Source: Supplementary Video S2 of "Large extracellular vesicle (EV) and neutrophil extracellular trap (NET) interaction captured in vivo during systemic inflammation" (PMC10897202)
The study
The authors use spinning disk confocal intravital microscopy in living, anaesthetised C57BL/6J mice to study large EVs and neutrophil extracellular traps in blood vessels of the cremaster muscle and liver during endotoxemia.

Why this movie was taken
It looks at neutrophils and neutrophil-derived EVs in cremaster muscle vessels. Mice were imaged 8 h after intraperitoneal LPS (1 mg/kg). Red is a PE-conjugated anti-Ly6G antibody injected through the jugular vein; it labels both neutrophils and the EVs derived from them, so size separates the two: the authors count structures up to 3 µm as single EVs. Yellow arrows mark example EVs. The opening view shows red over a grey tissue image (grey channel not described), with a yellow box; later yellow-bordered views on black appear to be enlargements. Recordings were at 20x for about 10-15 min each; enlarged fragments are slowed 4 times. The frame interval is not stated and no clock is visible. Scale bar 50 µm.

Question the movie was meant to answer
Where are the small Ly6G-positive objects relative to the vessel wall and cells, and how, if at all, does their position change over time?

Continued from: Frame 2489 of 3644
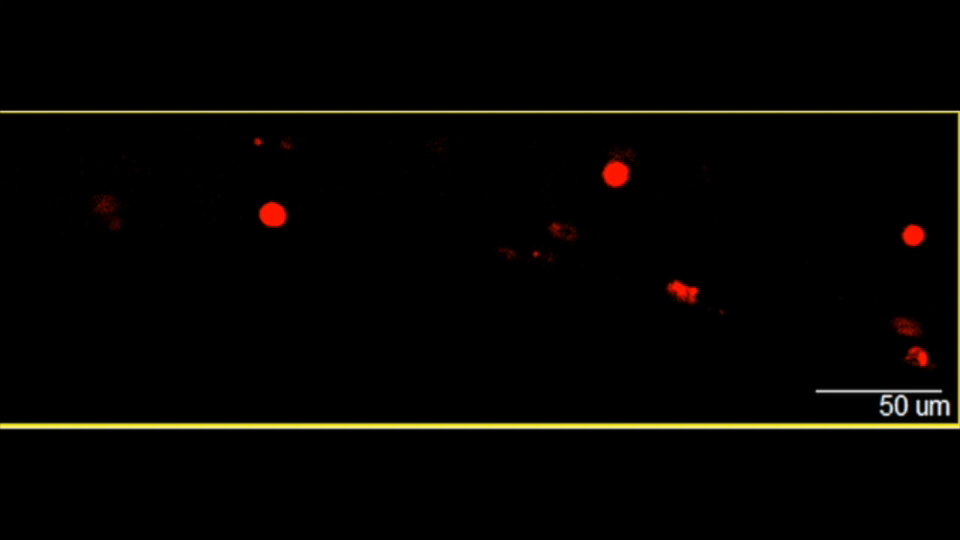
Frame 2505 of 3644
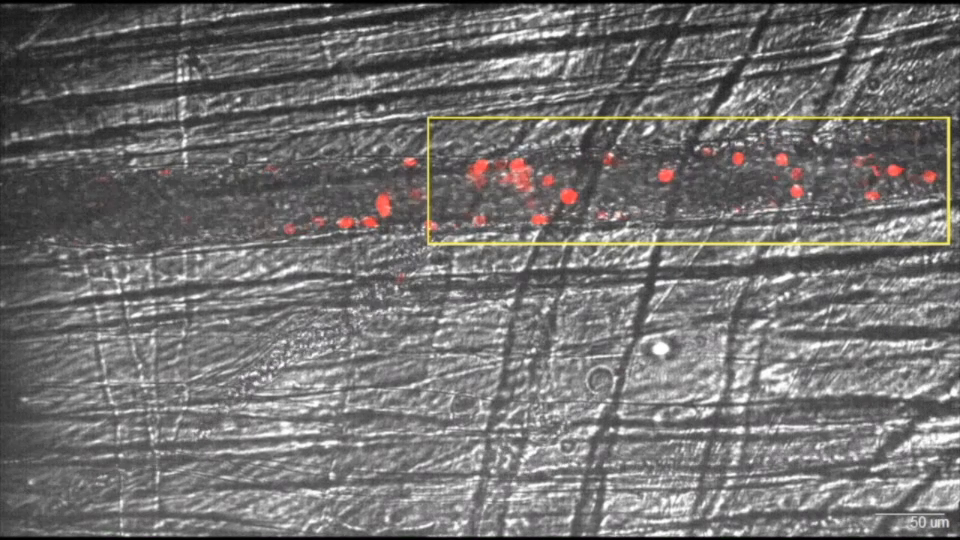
The view has cut to a third recording, probably another mouse or site: one wide venule-like vessel, about 55 µm across, full of granular blood. Just before the cut, three bright neutrophils in the earlier segment were still rolling, moving about 16–23 µm past held cells.

LPS-driven retention looks heavier here. About 20 neutrophil-sized Ly6G-positive bodies occupy the vessel, and over one short step more than half stay put, including three in a row along the lower wall and a patchy group, probably adherent neutrophils overlapping in depth. Others roll past: one moves about 40 µm out toward the unboxed segment, if matched correctly, while a neighbour shifts only about 5 µm.

Several small Ly6G-positive objects, about 3–5 µm and so around or above the EV cutoff, line both vessel margins and hold position, consistent with wall attachment. Another stays beside a narrow granular side channel outside the main vessel. One step cannot prove tethering.

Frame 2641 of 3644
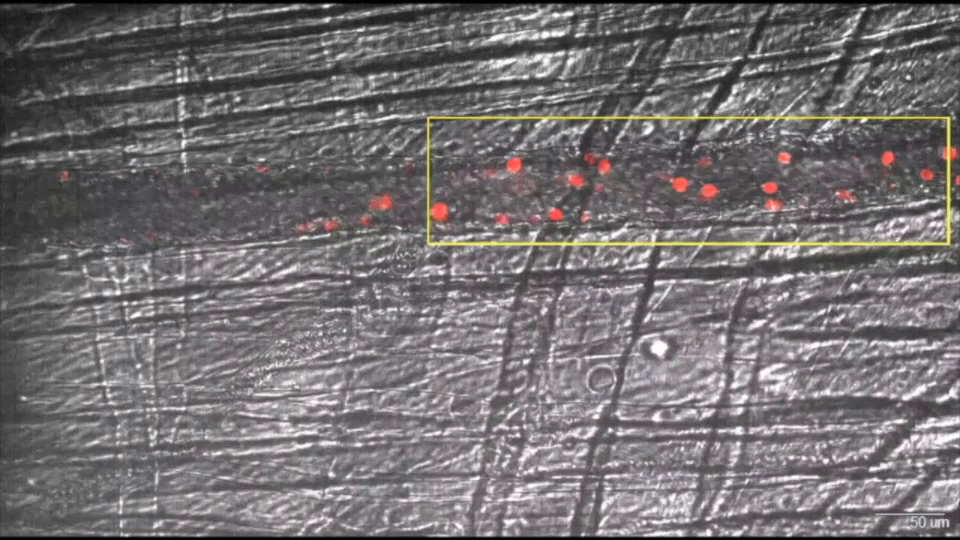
Most neutrophils in this vessel are passing through, while a smaller group is held, so I overstated adhesion after one short step. Bright cells inside the box keep changing between views. Near its middle a knot of four or five bright neutrophils gathers and partly disperses, and two that remain move only about 5–16 µm per view toward the unboxed segment. That is too slow for the rolling seen around them, so they are probably arrested and creeping. Against this traffic, a neutrophil-sized body outside the box and a smaller one at the upper wall stay put. Beside that wall object, a bright neutrophil arrives and then shifts only about 2 µm over three views, probably braking into arrest. A lower-wall neutrophil holds for about five views, then is lost.

The patchy adherent group fades in place almost to nothing while newcomers stay bright, which favours photobleaching, though depth change or detachment could contribute.

Small Ly6G-positive objects, about 3–5 µm, still line both margins, but most recur only intermittently, so lasting attachment is unproven. The one beside the side channel vanishes early, so it was transient or left focus. No shedding is seen.

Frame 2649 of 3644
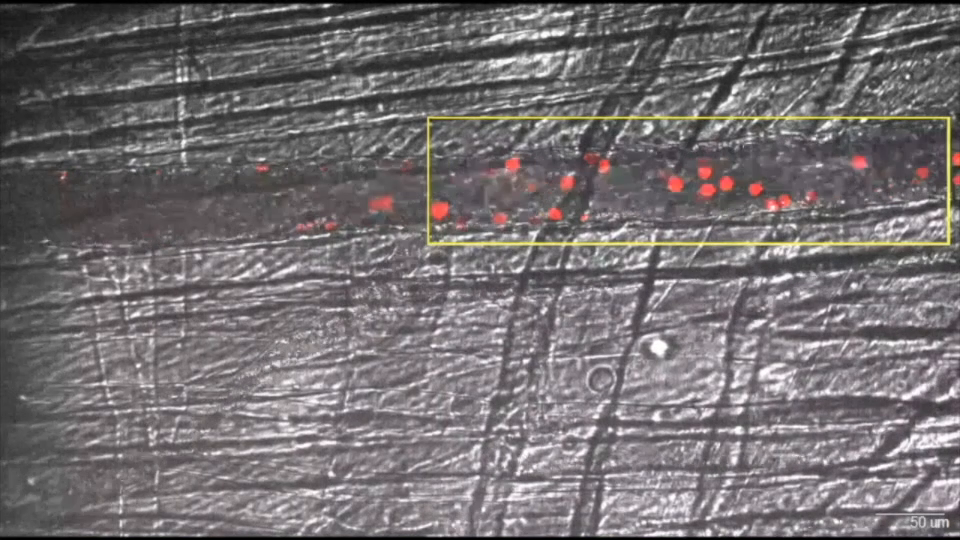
Rolling and held neutrophils separate within this single step. Along the box's lower half, one neutrophil rolls about 10 µm toward the unboxed segment, leaving behind a stationary neighbour at the lower wall. Another, nearer the upper wall, probably covers about 19 µm the same way, and a third about 7 µm. Two bright cells near the middle of the box shift only about 1–3 µm, and newcomers now sit close around them, making a loose group of four. Contact or locally dense selectin bonds may be slowing arrivals there, but one step could equally catch chance crowding.

The neutrophil beside the upper-wall object again stays put, supporting my suggestion of arrest.

Several small Ly6G-positive objects, about 3–5 µm, keep their places along both margins of the unboxed segment while cells move elsewhere, consistent with wall attachment. One near the patchy body by the box is no longer distinct. No shedding is seen.

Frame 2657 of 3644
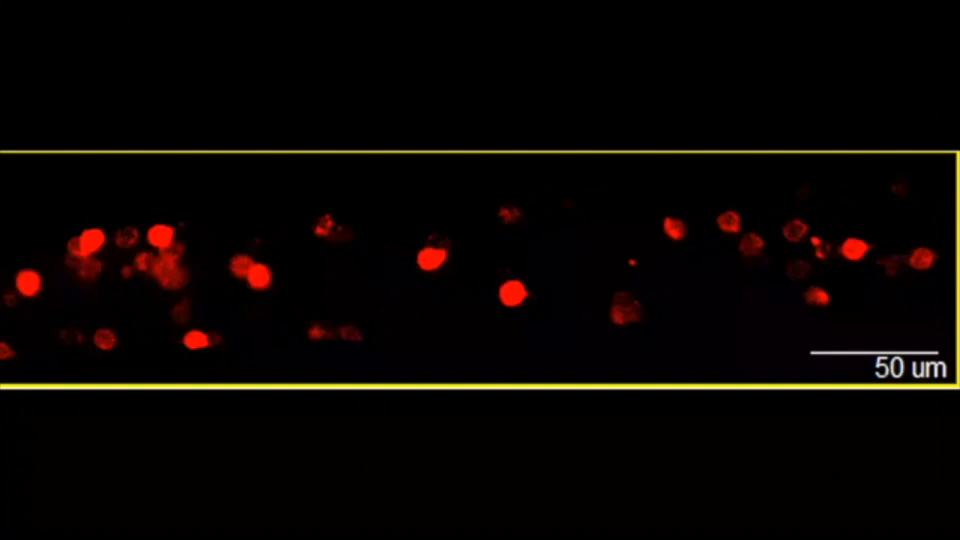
The view has switched to an enlargement of the boxed segment that replays this recording from its start, so no arrivals or departures can be read from the change. Neutrophils crowd this segment, with roughly 25 bodies of cell size, and none moves appreciably in the brief moment shown. That is too short to distinguish adhesion from rolling.

The patchy group now resolves into several dim, overlapping neutrophils, supporting my reading of adherent cells at different depths. A loose file near the lower margin matches the earlier lower-wall row, probably adhesion sites. Bright neutrophils touch dimmer ones in at least three places, perhaps newcomers meeting longer-held, bleached cells, though focus or labelling could also differ.

One Ly6G-positive object about 2 µm across, within EV size, lies alone near mid-lumen, over 10 µm from the nearest cell. Two beads of about 3–4 µm sit between a rimmed neutrophil and a bright, pointed one; they could be EVs, shed fragments or a cell extension. No release is seen.

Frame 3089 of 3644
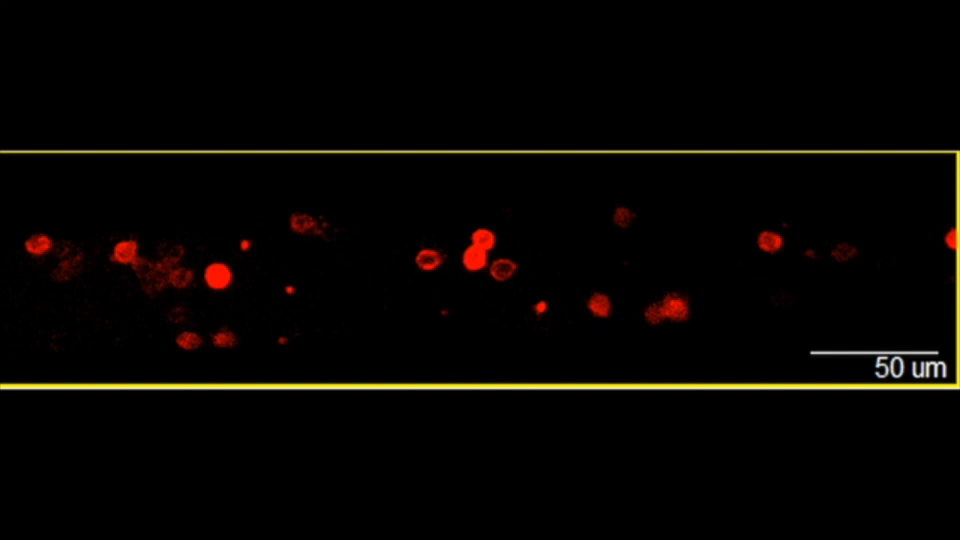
Ly6G-positive EVs here engage the wall with very different strengths. The mid-lumen EV holds its place while it fades, as expected of a tethered, bleaching object, and the beads beside the rimmed neutrophil also stay. Another, below the fixed rimmed neutrophil, creeps downstream by only a few micrometres per image. A third, near the lower margin, brakes unevenly from jumps of over 10 µm to 1–2 µm, suggesting accumulating bonds.

The first marked EV covers about 38 µm in one image, then 6 and 9, and comes nearly to rest; late in the interval an EV at that site, probably the same one, slips free and travels about 25–45 µm per image. Another marked object, about 4 µm wide and so just above the EV cutoff, crosses the whole segment at roughly 10–45 µm per image, as fast as the rolling neutrophils. EVs can therefore be held, let go and carried.

Neutrophils overtake the creeping EVs. One rimmed neutrophil stays fixed throughout while bright arrivals repeatedly contact it, which could brake them locally. Others creep a few micrometres, probably crawling, and the crowded upstream group thins late.

I overstated adhesion in the lower file: one neutrophil stays firmly, while another moves off unevenly. No shedding is resolved.

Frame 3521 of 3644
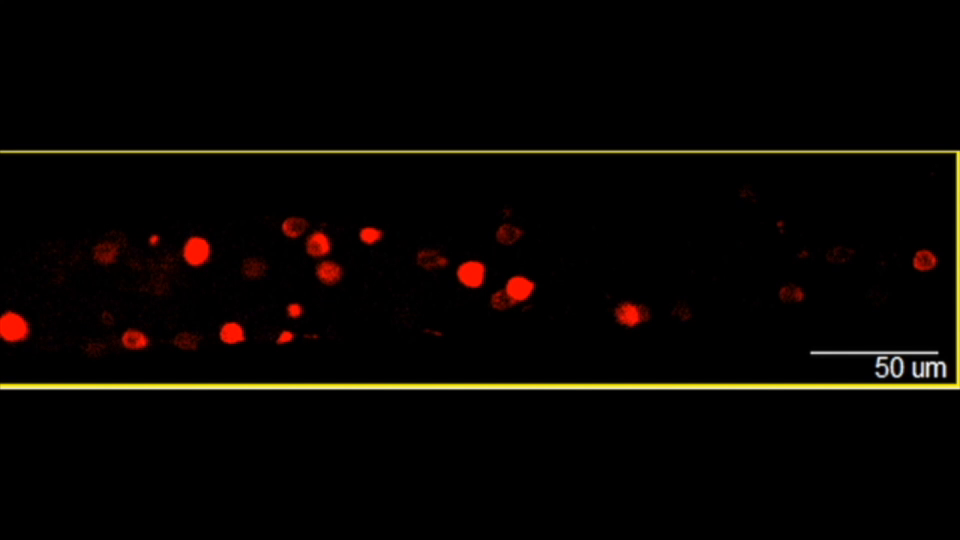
LPS-activated endothelium is capturing neutrophils here. One arriving cell covers about 55 µm, then 6 µm, then stays within 1 µm for four more views beside a held neighbour, as expected when integrins take over from rolling bonds. Another at the lower margin brakes similarly, then creeps 1–4 µm per view, probably crawling. Arrest is not always final: a dim neutrophil near the upper margin slips about 19 and 13 µm, then nearly stops again.

Ly6G-positive EVs are captured in the same way. The EV that was travelling fast at the end of the last interval covers about 36 µm more, pauses for several images, slips about 25 µm further and then stays fixed for the rest of the interval. Another object, 3–5 µm wide, probably jumps 25 µm, then advances only 0–6 µm per view while neutrophils overtake it. At the lower margin, the braking EV I described now stays fixed, and a second small object slows to about 3–4 µm per view and ends up overlapping it. These patterns suggest strengthening wall attachment. The marked EV creeps about 1 µm or less per image, then is gone just as a larger Ly6G-positive body passes its position, which may have knocked it loose or picked it up. No shedding is resolved.

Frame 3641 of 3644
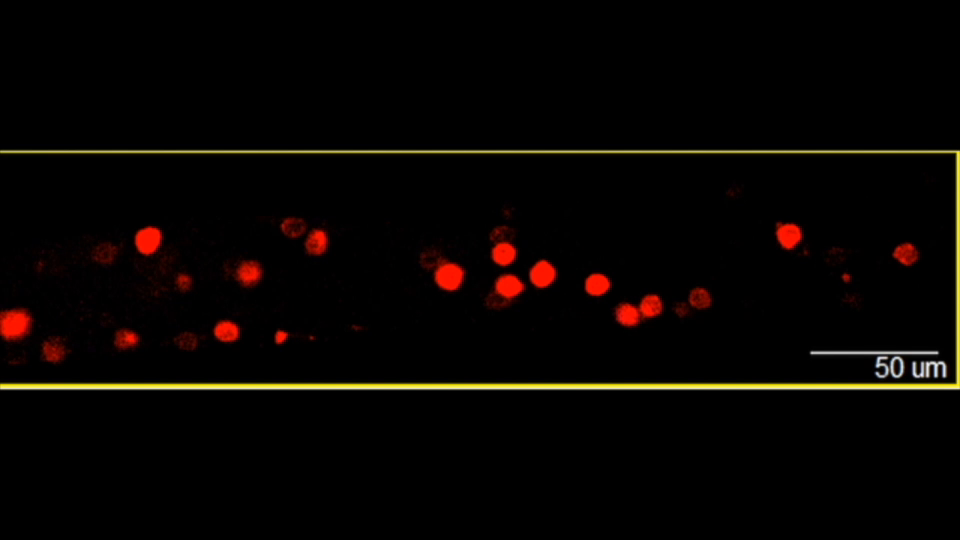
Capture and partial release now run side by side. Several bright neutrophils arrive and brake among held cells: one probably covers 47, 21 and 37 µm per view, while another nears a fixed neutrophil and creeps only about 5 µm. Local bonds or cell contact could slow them. A dim, slowly creeping neutrophil is overlapped by an arrival, then shifts 11–14 µm per view, perhaps dislodged by that contact.

Ly6G-positive EVs also settle. One about 3 µm wide, newly visible upstream, slows from 7 to 6 to 2 µm per view, then stops; a faint elongated fragment near the lower margin probably moves about 15 µm twice, then holds. The lower-margin EV stays within 2 µm, strengthening the case for firm attachment. A creeping neutrophil comes to rest over another stationary EV, hiding it; this could be binding, uptake or overlap in depth.

Across the enlargements, EVs travel, brake, stay held or slip free again: some creep while neutrophils overtake them, others move as fast as neutrophils or faster. No shedding is resolved in this interval, so the origin of most EVs remains open.

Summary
LPS-activated cremaster vessels hold some neutrophils and let others roll past. Probably selectin bonds slow the cells and integrins secure them; neither is labelled here. There are three recordings, and each enlargement replays the overview before it from the start, so the same events appear twice. With no clock or frame interval, speeds are given per new image; about 100 images make up each recording. If a recording spans 10–15 minutes, typical steps of 10–25 µm mean roughly 1–4 µm/s. In the first (217–1345), adherent neutrophils keep their places while others pass, and one pauses between two held cells, then releases. In the second (1353–2497), about half of a marginal file soon leaves, one rolling cell brakes almost to a stop by 2377, and traffic surges, then thins by 2489. The third, a wide venule-like vessel (2505–3641), carries the densest neutrophil population; arriving cells brake, some stop, and a few slip again. Ly6G-positive EVs travel, creep, brake, stay put or break free among these cells. Long-held cells and EVs fade gradually in place while newcomers stay bright, mostly as photobleaching predicts.

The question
Partly answered. Ly6G-positive EVs occur apart from neutrophils in the vessel's projection, beside them, and near the margins. Some hold position until they fade (353–1345, 2657–3089), probably tethered. Others move with the traffic at very different speeds: one marked EV covers 55–60 µm per image, faster than the rolling neutrophils (737), another creeps about 10 µm over a dozen images as neutrophils pass it (737–1169), and others stop and go (1945, 2377, 2489). In the third recording an EV probably brakes, rests, slips free, travels 25–45 µm per image and is held again (2657–3521). Some vanish, having detached or left focus; two do so as a neutrophil or similar body crosses them (2377, 3521). The wall is unlabelled and the enlargements lack tissue context, so wall contact is inferred from position and motion. The act of shedding is never resolved.

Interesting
1. Single EVs probably switch between held and moving states (2377–2489, 2657–3521), as neutrophils do. Small vesicles may form intermittent adhesive bonds, or drift between near-wall and faster flow. Stop-and-go motion: fairly sure; bonds: less so. Test with faster imaging, labelled endothelium and flow tracers, then block P-selectin, PSGL-1 or Mac-1.

2. Some arriving neutrophils brake beside held ones (1345, 2489, 3089–3641), but others pass without slowing, and moving cells close to other bodies take steps about as long as those further away. Held cells may therefore not capture newcomers in general; both may favour the same adhesive patch. Unsure of cause. Test by comparing stopping near held cells with randomised positions, mapping ICAM-1 and P-selectin, and blocking L-selectin or PSGL-1.

3. A bright 3–4 µm object appears where a departing neutrophil had slid over a dim one, at a spot that was empty before (1345). The cell probably left membrane behind or dropped an EV it was carrying. In vitro, rolling mouse neutrophils pull membrane tethers 2–30 µm long that break and let the cell jump forward (PMC4928115), a possible source of such fragments. Moderate confidence that it was newly left, low for the mechanism. A wavy strand behind another EV is more likely movement during exposure. Test with fast three-dimensional imaging of membrane-reporter neutrophils.

